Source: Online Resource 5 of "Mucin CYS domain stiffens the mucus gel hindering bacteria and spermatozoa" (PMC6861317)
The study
The authors ask whether adding rCYSx12, a recombinant protein made of 12 copies of the mucin CYS domain, changes the properties of mucus. They use mucus from mucus-secreting HT29-MTX cell cocultures and from the mouse colon, and follow beads, bacteria and spermatozoa in it.

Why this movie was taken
It compares swimming bacteria in colonic mucus of two genotypes. Fluorescent Salmonella enterica serovar Typhimurium (PhoPc strain, shown green) was added to mucus freshly scraped from the whole colon and diluted 1:1 with PBS. Left: mucus from wild-type mice. Right: mucus from transgenic littermates that secrete rCYSx12 into the gut. The transgene product carries a GFP tag; the paper does not say whether it is visible here. Inverted microscope, x40, 4 frames per s for 60 s; printed clock 0.00 to 60.00 s. No scale bar is visible in the frames supplied.

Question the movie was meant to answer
Does the movement of S. enterica (swimming speed and straightness of path) differ between the two mucus samples, and if so, how?

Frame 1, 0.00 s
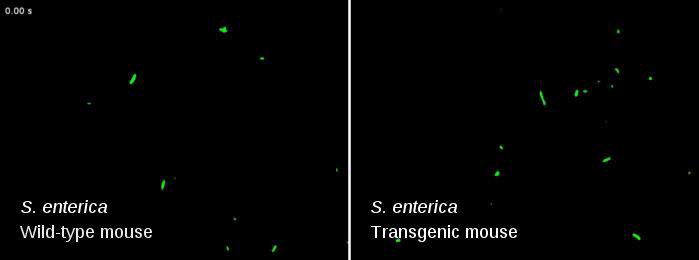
Salmonella swims by turning several flagella as a bundle, running forward and then tumbling to a new heading. Here it must do this in colonic mucus, a hydrated network built in the mouse mainly from the gel-forming mucin Muc2. Muc2 carries CYS domains, which are thought to stick to one another through weak, reversible bonds that help hold the network together. The transgenic mice secrete a chain of twelve such domains, which could add cross-links, tighten the mesh and hinder a cell's body or flagella. The comparison therefore uses the bacteria as probes of the gel. Two things could mask a difference: dilution with PBS loosens both samples, and in other work active PhoP lowers flagellin expression, so some cells may swim poorly in either mucus.

At the start, both samples hold sparse, mostly separate bacteria, roughly ten in wild-type mucus and somewhat more in transgenic mucus. Some lie in the focal plane as rods, one in the transgenic sample long enough to be an undivided cell or a pair end to end. Fainter dots are probably cells tilted or out of focus, though GFP-tagged product is possible in the transgenic sample. The mucus itself is unlabelled, and one instant cannot tell swimming cells from trapped ones.

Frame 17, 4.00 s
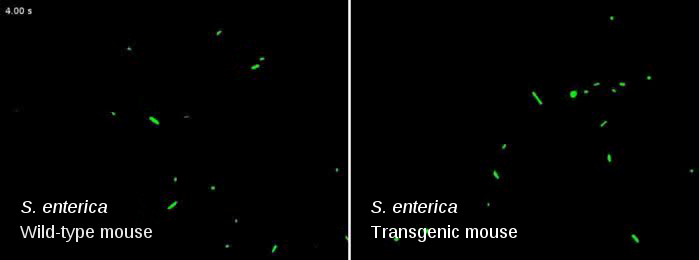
Some Salmonella in the wild-type mucus now prove to be swimming, while those in the transgenic mucus mostly reorient in place. In wild-type mucus one rod swings its heading and advances steadily by about four body lengths. Another runs a few lengths, turns and comes back past its starting point, and a third leaves its neighbour and follows a winding path. Other bacteria beside them hardly move, so bulk flow cannot explain this travel. The stationary cells may be snagged in mucin or not swimming.

In transgenic mucus the long cell rocks, other rods pivot, and one apparently tips end-on into a round profile. A few shift slowly, by roughly a body length. This would fit a denser, rCYSx12-cross-linked mesh that blocks travel but leaves room to turn. Brownian motion of poorly flagellated cells could look similar, and four seconds in one field per genotype cannot separate these.

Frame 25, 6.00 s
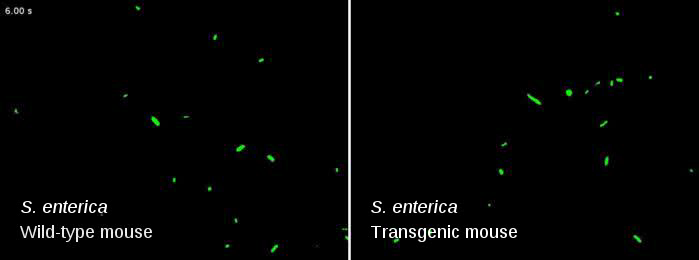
The wild-type mucus now lets Salmonella make long runs. One cell beside a neighbour swings sharply within a quarter second, then runs almost straight for about a second, slows, veers and nearly halts, covering roughly eight body lengths. The abrupt turn before a run resembles a tumble. A second rod covers a similar distance more slowly, keeping its heading along its long axis. Thermal motion would not carry cells this far this straight, so flagella are probably driving them. Their different directions, past bacteria that stay put, again exclude bulk flow. A dimmer cell also travels several lengths, so motility is mixed rather than uniform.

In transgenic mucus no bacterium makes a comparable run. The long rod rotates, others pivot or shift by about a body length, and the round profile stays nearly in place. The contrast supports confinement by an rCYSx12-reinforced mesh, but weak flagellation, sticking of cells to mucin or local variation in the scraped mucus could still contribute.

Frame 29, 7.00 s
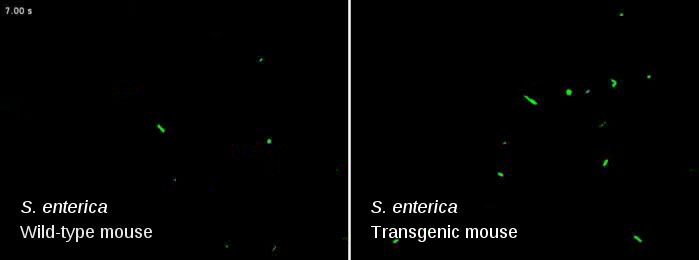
In wild-type mucus, some Salmonella keep travelling and reorienting, partly in depth, where the mesh evidently leaves room. One rod tips end-on within a quarter second, shifts more than a body length toward its neighbour, then fades, probably leaving the focal plane. The neighbour swings its axis back and forth by roughly a right angle before the pair can no longer be told apart. A dim cell elsewhere advances one to two lengths in half a second before vanishing, while the larger rod creeps about one length along its axis. Many stationary cells fade together in the last quarter second, so a shift of focus or image processing is likelier than a mass departure.

In transgenic mucus, cells still pivot or creep without a long run. Two neighbouring cells come to form a hooked shape, probably by touching. Confinement remains plausible, but this second adds little, because wild-type cells are also dropping out of view.

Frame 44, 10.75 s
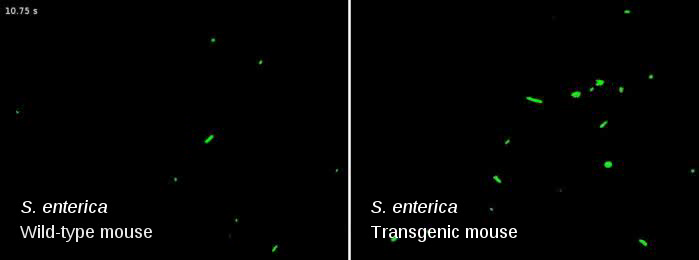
A Salmonella in wild-type mucus now makes a sustained curved run, the clearest directed movement of this interval. The larger rod, creeping earlier, travels about five body lengths in 3.75 s. Its long axis swings gradually along an arc, so flagella are probably driving the body forward without a tumble. The pace is modest, just over one length per second, perhaps because even wild-type mucus resists it. The round cell shifts more than a body length, then leaves view by 8.25 s, whereas cells that faded at 7.00 s reappear in place, confirming they had not departed. Several still only pivot.

In transgenic mucus the long rod rocks nearly in place, and the round cell elongates again, supporting the end-on reading. The hooked pair separates by 9.5 s and drifts two to three lengths apart, so its contact was transient and small displacements remain possible. Restricted travel fits a tighter rCYSx12 mesh, but one wild-type runner cannot exclude differences in cell motility.

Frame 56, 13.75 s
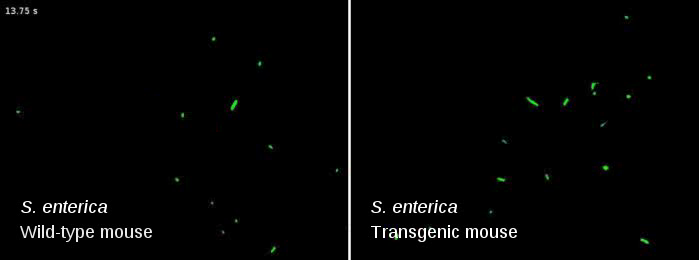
In wild-type mucus, the larger Salmonella keeps swimming, advancing about four body lengths in 3 s, at much the same pace as before. Its body rocks about the heading while the path stays nearly straight, as expected of flagellar thrust with small deflections and no large reorienting tumble. A dim cell enters view by 12.25 s and appears to cover several lengths in 1.5 s before veering, so this rod is probably not the only swimmer. Most neighbours stay put.

In transgenic mucus, the long rod turns slightly in place, shorter rods swing more widely, and the round cell alternates between round and elongated as it tips in depth. A faint cell drifts about two lengths while coming into focus; none makes a sustained run.

This pivoting weakens my earlier picture of a tight cage, which should hinder rotation more than travel along the axis. Loose pockets between denser mucin, or poorly propelled cells turned by Brownian motion, which rotates short rods faster, fit as well.

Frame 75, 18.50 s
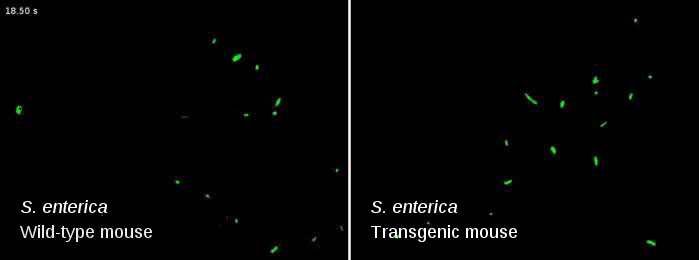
Several Salmonella in wild-type mucus now travel at once, so the difference no longer rests on one runner. The larger rod covers about three body lengths by 16.00 s, then slows almost to a halt while still pointing along its path, and by 18.50 s has swung its axis well away. It may have met denser mucin or lost thrust; the later turn could be a tumble or passive rotation. A dim cell follows an arc of several lengths by about 16.00 s, and a third winds along while turning repeatedly. Later crossings make their identities uncertain.

In transgenic mucus, one rod moves steadily about three lengths in 4.75 s, well below the larger wild-type rod's early pace. This mesh is therefore passable, and slow swimming or local creep of the gel could explain it. The long rod stays put, its neighbours mainly pivot, and a small cell wanders back and forth as if diffusing. Slowed, interrupted travel now fits better than complete trapping, but differences in motility remain possible.

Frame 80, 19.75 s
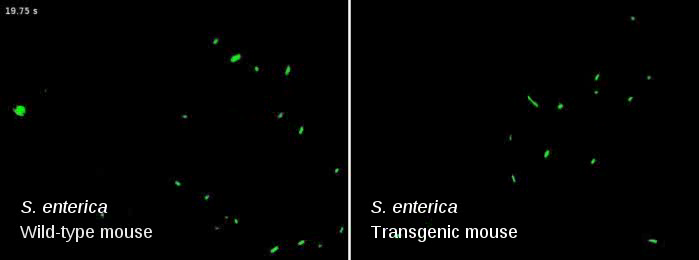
In wild-type mucus, three Salmonella now run at once, and the gel evidently offers open paths between its obstacles. A rod darts away from a small neighbour, covering about three body lengths in half a second. That is several times the pace of the earlier sustained run. It then slips back by less than a length, swings its axis and advances again. A tumble or a collision with denser mucin could explain this stop-and-go.

The neighbour meanwhile heads off in another direction, followed at a steady gap along nearly the same line by a third cell. Each covers several lengths before the leader turns sharply by 19.75 s. Shared flow could mimic their parallel travel, but the stationary cells nearby and the leader's turn favour swimming, perhaps through one channel.

In transgenic mucus, one rod swings through roughly a right angle and others tilt or shift by about a length or less, while the long rod stays put. None runs, so travel again differs more than rotation. Two cells fade, probably leaving focus, so motion in depth is missed.

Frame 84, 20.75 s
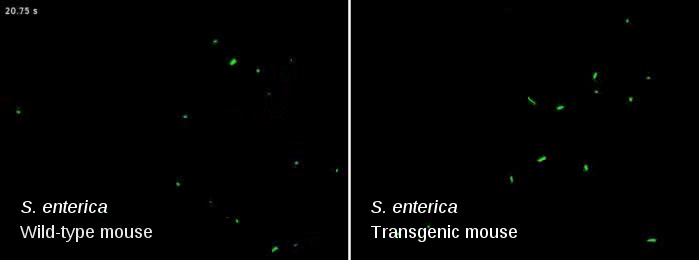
Salmonella in wild-type mucus keeps swimming in several directions, now less evenly. One rod runs nearly straight for about four body lengths along its long axis, and covers almost two-thirds of that in the first half second. It slows and dims without turning, so it is probably meeting denser mucin, losing thrust or angling out of focus. A nearby cell goes roughly the opposite way for about three lengths and bends to one side as it fades. Opposed paths past immobile neighbours argue against bulk flow. The larger rod only pivots and shifts by less than a length. One large, bright body shrinks to a dot within 0.25 s as other cells dim, so focus or processing explains this better than loss of bacteria.

In transgenic mucus, two neighbouring rods swing widely while moving about one length the same way, and a distant cell shifts similarly. The long rod stays put, so local gel creep or independent slow movement is likelier than general flow. Again, rotation is freer than travel.

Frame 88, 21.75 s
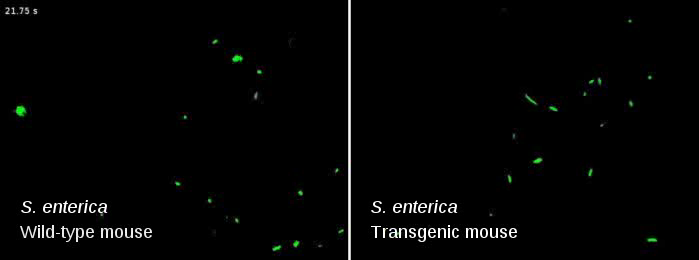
In wild-type mucus, one Salmonella now makes a steady curved run, so parts of this gel evidently allow swimming without stop-and-go. The cell advances by nearly equal steps, about four body lengths in 1 s, and its heading bends smoothly to one side with no sharp turn that would suggest a tumble. Drag from a nearby surface, which makes swimmers circle in other settings, or a curved path between mucin obstacles could bend it. A second cell drifts about two lengths more slowly, then dims. The larger rod mostly pivots, and most neighbours stay put, so flow remains unlikely. The large bright body swells back in place, confirming that its shrinkage was not loss of bacteria.

In transgenic mucus, a rod moves about one length toward the long rod while turning, and others pivot or shift by less. Several dim cells come into view, probably from another depth, but around the upper pair their identities are uncertain. None makes a comparable run, so travel still differs more than rotation.

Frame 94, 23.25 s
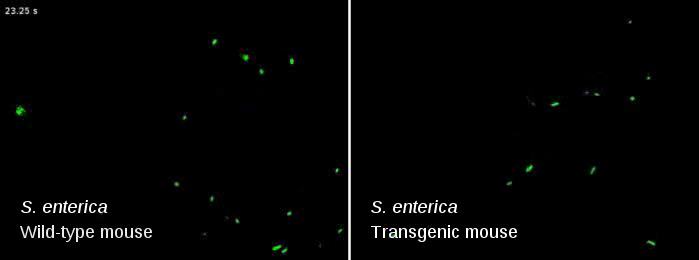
Salmonella in wild-type mucus now show travel that is intermittent and spread over several cells, so open paths here probably have ends or sharp turns. One dim cell advances briefly, nearly reverses within a quarter second, then runs about three body lengths in a second along a shallow curve before leaving focus. That turn fits a tumble or deflection by mucin. Another hesitates, then covers about three lengths in a different direction. A third comes into focus and moves about two. A bright rod creeps toward an immobile neighbour and stops beside it, perhaps at the same patch of dense mucin.

In transgenic mucus, one rod of the upper group moves about one length in a quarter second, turns, then slows, for roughly two lengths in all, though crossings leave its identity uncertain. Another shifts just over a length while swinging, and others mainly pivot. The long rod fades in place, probably losing focus. Short bursts are therefore possible here, and shortened travel fits better than complete arrest.

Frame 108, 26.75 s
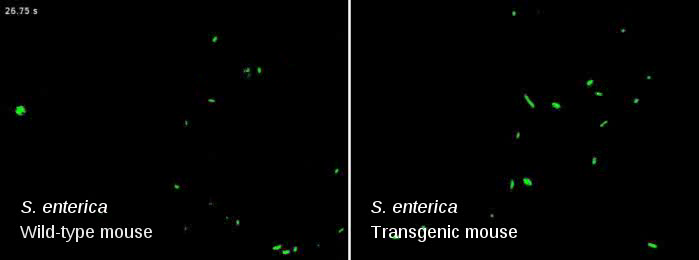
Salmonella in wild-type mucus keeps travelling, but slowly and in stages, so this gel lets cells through while holding them up along the way. One rod covers about four body lengths in 3.5 s, with a near stop around 25 s, and ends beside an immobile pair. A patch of dense mucin could have gathered them there. Another comes into focus, lingers for half a second, then moves about two lengths and veers sharply for roughly two more. That turn fits a tumble or a deflection. The larger rod, a runner until about 16 s, swells into a round profile by 25.25 s and then fades almost in place, so it has probably tipped and left the focal plane. Most neighbours stay put.

In transgenic mucus, one lower rod creeps nearly two lengths, mostly along its axis, while its companion swings but stays within about a length, and another rotates almost on the spot. The long rod reappears where it faded, confirming that it had lost focus rather than left. Two more rods brighten abruptly where faint traces lay 3 s earlier, so they were probably present out of focus. The simultaneous brightening suggests a change of focus or image processing, not arrivals. Slowed travel still fits an rCYSx12-tightened mesh, although weak propulsion would look similar.

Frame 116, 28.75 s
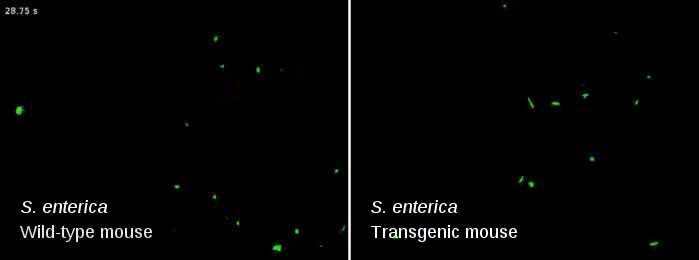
In wild-type mucus, Salmonella still finds open routes, and a cell held among neighbours is not necessarily trapped for good. One rod runs about eight body lengths in 2 s, fastest in the first second. It bends steadily to one side until it is heading back, with no clear stop or sharp turn, which fits drag from a nearby surface or a curved path around mucin better than a tumble. From the cluster where a swimmer stopped earlier, one cell departs after 27.75 s, covers about three lengths and slows. A dense patch there, which I suggested, would therefore hold cells only temporarily, though close contact hides which cell left. Another dim cell crosses the focal plane briefly.

In transgenic mucus, the two lower rods swing and shift about one length, two upper cells converge into a hooked shape, and a small cell drifts one to two lengths. These movements go in different directions, so common flow is unlikely. The long rod only tilts. The two rods that brightened at 26.75 s fade again in place, supporting a focus or processing change. Again, travel differs more than rotation.

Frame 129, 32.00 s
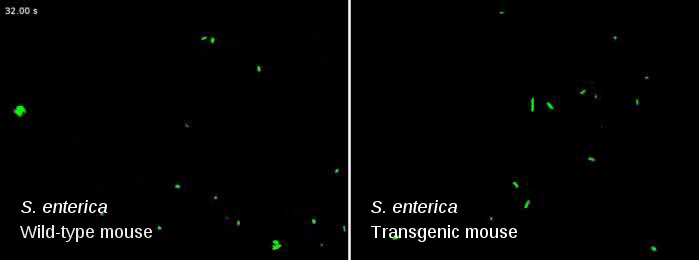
Two Salmonella in wild-type mucus now double back and swim out again, so this gel leaves room to reverse as well as advance. One rod slows as it bends around, then curves past the stationary uppermost cell without stopping, covering about ten body lengths. The other approaches the neighbouring cluster, turns beside it and heads back, travelling roughly eight. They curve in opposite senses, so drag from one shared surface, which I suggested earlier for single curved runs, cannot explain both; steering around mucin or reorienting tumbles fits better. Their neighbours stay put.

In transgenic mucus, a lower rod moves steadily, mostly along its long axis, for just over two lengths in about 2 s, while its companion mainly swings. That suggests slow propulsion rather than Brownian motion, although local gel creep remains possible. A rod beside the long one rotates well past a right angle while shifting less than a length, and the hooked pair separates. The rCYSx12 mucus therefore appears to slow and shorten travel more than it prevents turning, unless these cells simply swim weakly.

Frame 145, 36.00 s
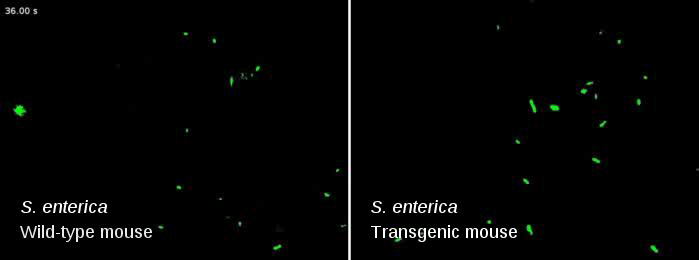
Salmonella in wild-type mucus keeps reversing and revisiting the same places, so its speed brings only modest net displacement and its paths are far from straight. One cell retreats about four lengths from the stationary uppermost cell, returns to touch it by 34.00 s, then swims away again. The contact did not hold it. A second, seen beside an immobile rod at 34.75 s, moves four or five lengths away in 1.25 s. A third follows an arc, stalls for about half a second, then doubles back, covering roughly nine lengths. That pause and return fit a blocked passage or a tumble.

In transgenic mucus, one lower rod advances about three lengths after 33.25 s, largely along its long axis, while its companion mainly swings. This strengthens the case for slow propulsion, because their separation grows in a way common gel creep would not explain. The long rod and its neighbour only turn, and two cells come into focus in place. Even the most mobile cell here remains slower than the wild-type runners, consistent with, but not proof of, an rCYSx12-tightened mesh.

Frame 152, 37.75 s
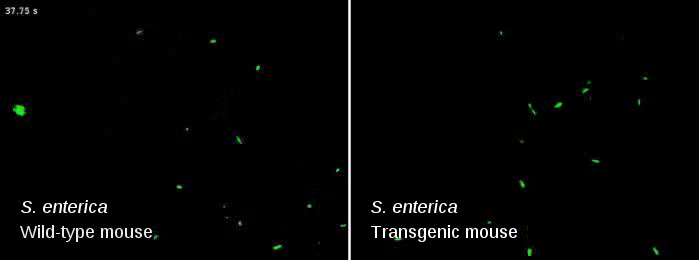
Salmonella in wild-type mucus keeps swimming through open but uneven paths, and three cells travel in different directions past neighbours that hold still, so bulk flow cannot carry them. One cell makes the longest run here, roughly eight body lengths in 1.75 s. It bends to one side, then the other, and nearly halts around 37.5 s before moving on, as if briefly checked by denser mucin or a short loss of thrust. A second barely advances for half a second, then picks up speed and runs about six lengths. A third covers two or three lengths, veers and stalls.

In transgenic mucus, the advancing lower rod continues for two to three lengths, steadily and along its long axis, which again favours slow propulsion. Its path is nearly straight, yet its pace is only a third to a half that of the two wild-type runners. In this cell rCYSx12-containing mucus may therefore be lowering speed more than straightness, though a weak swimmer would look the same. Its companion and the rod beside the long one mainly pivot. Several cells dim together at 37.75 s, so focus or processing, not departure, is likely.

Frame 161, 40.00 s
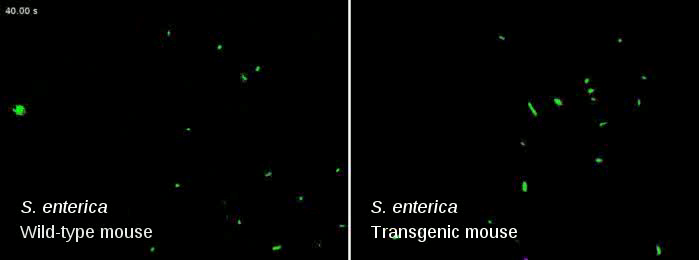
Salmonella in wild-type mucus still alternates runs with reversals. One cell starts slowly, covers about five body lengths between 38.5 and 39.25 s, halts, then heads partly back for just over one. Another near the top moves off, nearly reverses, runs two to three lengths and veers sharply, while a third retreats and then returns. Stops before turning fit tumbles or dead ends in the mesh, so speed is gained without straightness. A further cell comes into focus beside the stationary cell next to the uppermost one.

In transgenic mucus, nearly all cells vanish at 38.5 s, return within a quarter second, vanish again at 39.0 and 39.25 s and reappear almost where they were. Wild-type cells did not fade, and so quick a return makes processing of this recording, or a jump in focus, far likelier than movement of the bacteria. The rod nearest the long one swings by tens of degrees without moving off, and another emerges where a faint trace lay. The slow swimmer reaches the lower edge of the field and passes out of view, removing this sample's best evidence of propulsion.

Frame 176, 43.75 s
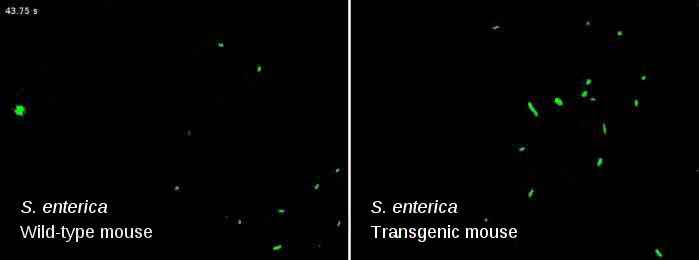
Salmonella in wild-type mucus still moves in bursts separated by pauses. One rod runs about four body lengths by 41.25 s, then lingers among dim cells near its endpoint. A nearby cell shifts back about a length, then sets off after 42.0 s, covering roughly four lengths in a second before almost stopping. Their close approach leaves identities slightly uncertain. Most neighbours hold position, and a few cells fade, probably leaving focus, so fewer swimmers can be followed than before.

In transgenic mucus, a lower rod swings from upright to nearly level by 41.0 s, stays near level for almost a second, then turns back past upright by 43.75 s, while shifting only about a length. Such reversing rotation suggests loose fluid around the body and fits Brownian turning or weak propulsion better than firm attachment to mucin. An uppermost cell moves nearly two lengths, and two clustered cells meet and separate. The long rod stays put, and the slow swimmer has not recognisably returned. Travel still differs more than rotation, leaving poor propulsion a live alternative to an rCYSx12-tightened mesh.

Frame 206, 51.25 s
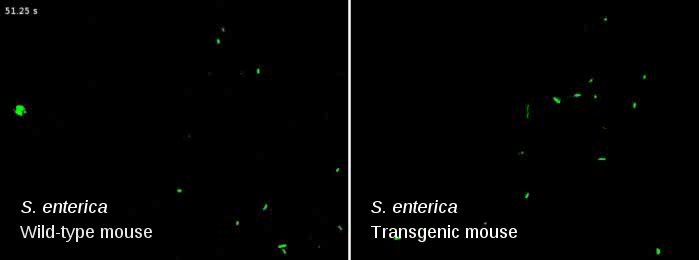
Salmonella in wild-type mucus still moves in bursts with pauses. One cell swims about nine body lengths in 2.5 s, pausing at 46.25 s near the bright rod that had come to rest beside its immobile neighbour at 23.25 s. After about a second it closes the last two lengths and settles crosswise against that rod from 48.75 s, held perhaps by mucin around it or by cell contact. Elsewhere a rod shifts one to two lengths, then covers about six between 48.75 and 50.0 s. It may then double back four or five lengths, though another swimmer could have taken its place.

In transgenic mucus, most cells fade by 46.25 s and gradually return almost in place, while one near the lower edge shows briefly. A focus shift is likelier than departure, and wild-type cells did not fade. A lower rod swings from upright to level without leaving its spot, and the uppermost cell drifts about two lengths in 7.5 s. The long rod tilts upright and shows a kink and a faint gap, favouring two cells end to end, although dimming could mimic this. Confinement or weak propulsion both still fit.

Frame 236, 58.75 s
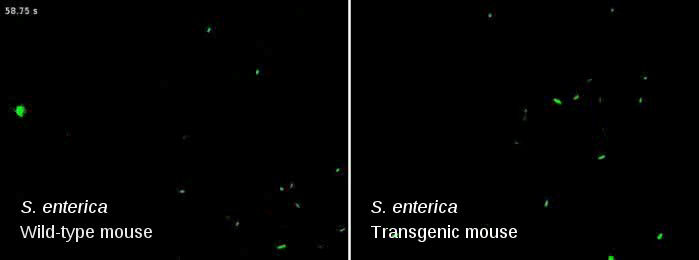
Salmonella in wild-type mucus still swims off after contacts, so these contacts do not hold cells for long. The cell resting crosswise against the bright rod shifts along it by 52.5 s, and by 53.75 s the rod is alone, with a cell about two body lengths away that is probably the departing one. Several swimmers then rearrange nearby, too crowded to follow individually. At the top, two cells meet at 52.5 s and separate; one stays, ending about two lengths from its start.

In transgenic mucus, the lower rod turns from upright to level and back while drifting about two lengths in 7.5 s, largely sideways to its axis by the end. That suggests Brownian drift or local gel creep more than flagellar thrust. Its dim neighbour moves the other way, so flow is not shared. The long rod repeatedly reappears as two segments with a gap, strengthening the end-to-end reading. Slow drift without runs still fits either a tightened mesh or weak propulsion.

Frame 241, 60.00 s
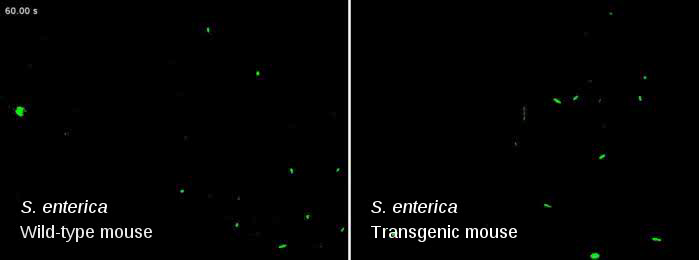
In wild-type mucus, Salmonella still finds both open and obstructed routes at the end of the movie. From a crowded group, one cell makes a nearly straight run of six or seven body lengths in 1.25 s, dimming as it probably leaves focus. Its neighbour covers about three lengths, slows by 59.5 s and turns partly back, as after a tumble or a dead end. A third moves about two lengths, then stays put.

In transgenic mucus, the lower rod swings from upright to level through a rounder, end-on profile, almost on the spot. A large bright body at the lower edge shifts about two lengths steadily, possibly the slow swimmer returning. The long rod now looks faintly three-part, weakening my two-cell reading.

Over the minute, speed and range appear lower in rCYSx12 mucus, as a tighter mesh would predict; straightness differs less clearly. Weak propulsion and single-field sampling remain alternatives.

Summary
Salmonella swims by pushing with rotating flagella through fluid spaces in mucus, a mesh built largely from Muc2. Extra CYS domains in rCYSx12 could add cross-links, narrowing those spaces or raising drag.

In wild-type mucus, swimmers and stationary cells coexist throughout. Cells run from the first seconds (4–6 s), several at once by 19.75 s, and one covers about eight body lengths in 2 s by 28.75 s. Runs curve, stall and reverse, notably at 32–36 s, and swimmers leave after contacts (28.75, 53.75 s). Movement continues to 60 s.

In transgenic mucus, most cells pivot, tip or drift. The long rod stays within about one of its own lengths over the minute, while one lower rod wanders about six of its lengths without a run. Another lower rod is the only sustained traveller: it comes into view near 13.5 s, moves about three lengths, turns back at about 17 s, and finally advances along its axis until it leaves the field near 40 s. Movement is therefore slowed rather than abolished. Opposed directions and fixed neighbours argue against bulk flow. Shared fading, as at 38.5–39.25 s, probably reflects focus or processing.

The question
The movie answers this partly. Salmonella appears slower and covers less distance in rCYSx12 mucus. The faster wild-type runners reach about four to six lengths per second (6.00, 19.75, 28.75, 37.75 s), whereas the best transgenic swimmer makes roughly one to one and a half (33.25–37.75 s). The ranges overlap, because the larger wild-type rod also swam at only a little over one length per second (7–16 s).

Straightness is unresolved. Wild-type paths often bend or reverse (32.00–36.00 s). The transgenic swimmer is nearly straight from second to second but reversed once, and most other transgenic cells move too little to separate directed travel from jitter. A tighter mesh explains the slowing. The study's movie of 1 µm beads supports it: over 1 s, beads in its transgenic field had about one twentieth of the mean squared displacement of those in its wild-type field, and beads have no motility to lose. Weak propulsion, local mucus variation and missed motion in depth could still contribute here. One field per genotype cannot give a population estimate.

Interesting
1. Rods in transgenic mucus turn widely while hardly travelling (13.75, 43.75 s). Most also jitter more than the held wild-type cells: over 5 s they typically shift about half a body length or more, while most held wild-type cells shift less. They may occupy fluid pockets or lack thrust; tight caging fits less well. I am fairly sure of the pattern, not the cause. Compare flagellated, paralysed and flagella-less strains with inert rods, measuring rotation and translation in three dimensions.

2. Wild-type mucus holds runners beside cells that barely move (13.75–60.00 s). Either motility differs between cells, possibly because active PhoP lowers flagellin, or the gel is patchy. I am confident of the mixture. Label flagella and mucin together, and test the same culture in buffer.

3. In wild-type mucus, a small signal seen at 13.75 s sits where a large, irregular body lies at 23.25, 37.75 and 60.00 s. It grows from a dot to nearly full size between 18.25 and 19.0 s with no cell seen arriving, shrinks and swells again near 20–21 s, and hardly moves afterwards. That is too quick for recruitment, so a clump or debris coming into focus, or processing, is likelier than a trapped cell seeding an aggregate. I am unsure what it is. Take z-stacks with DNA and mucin stains.

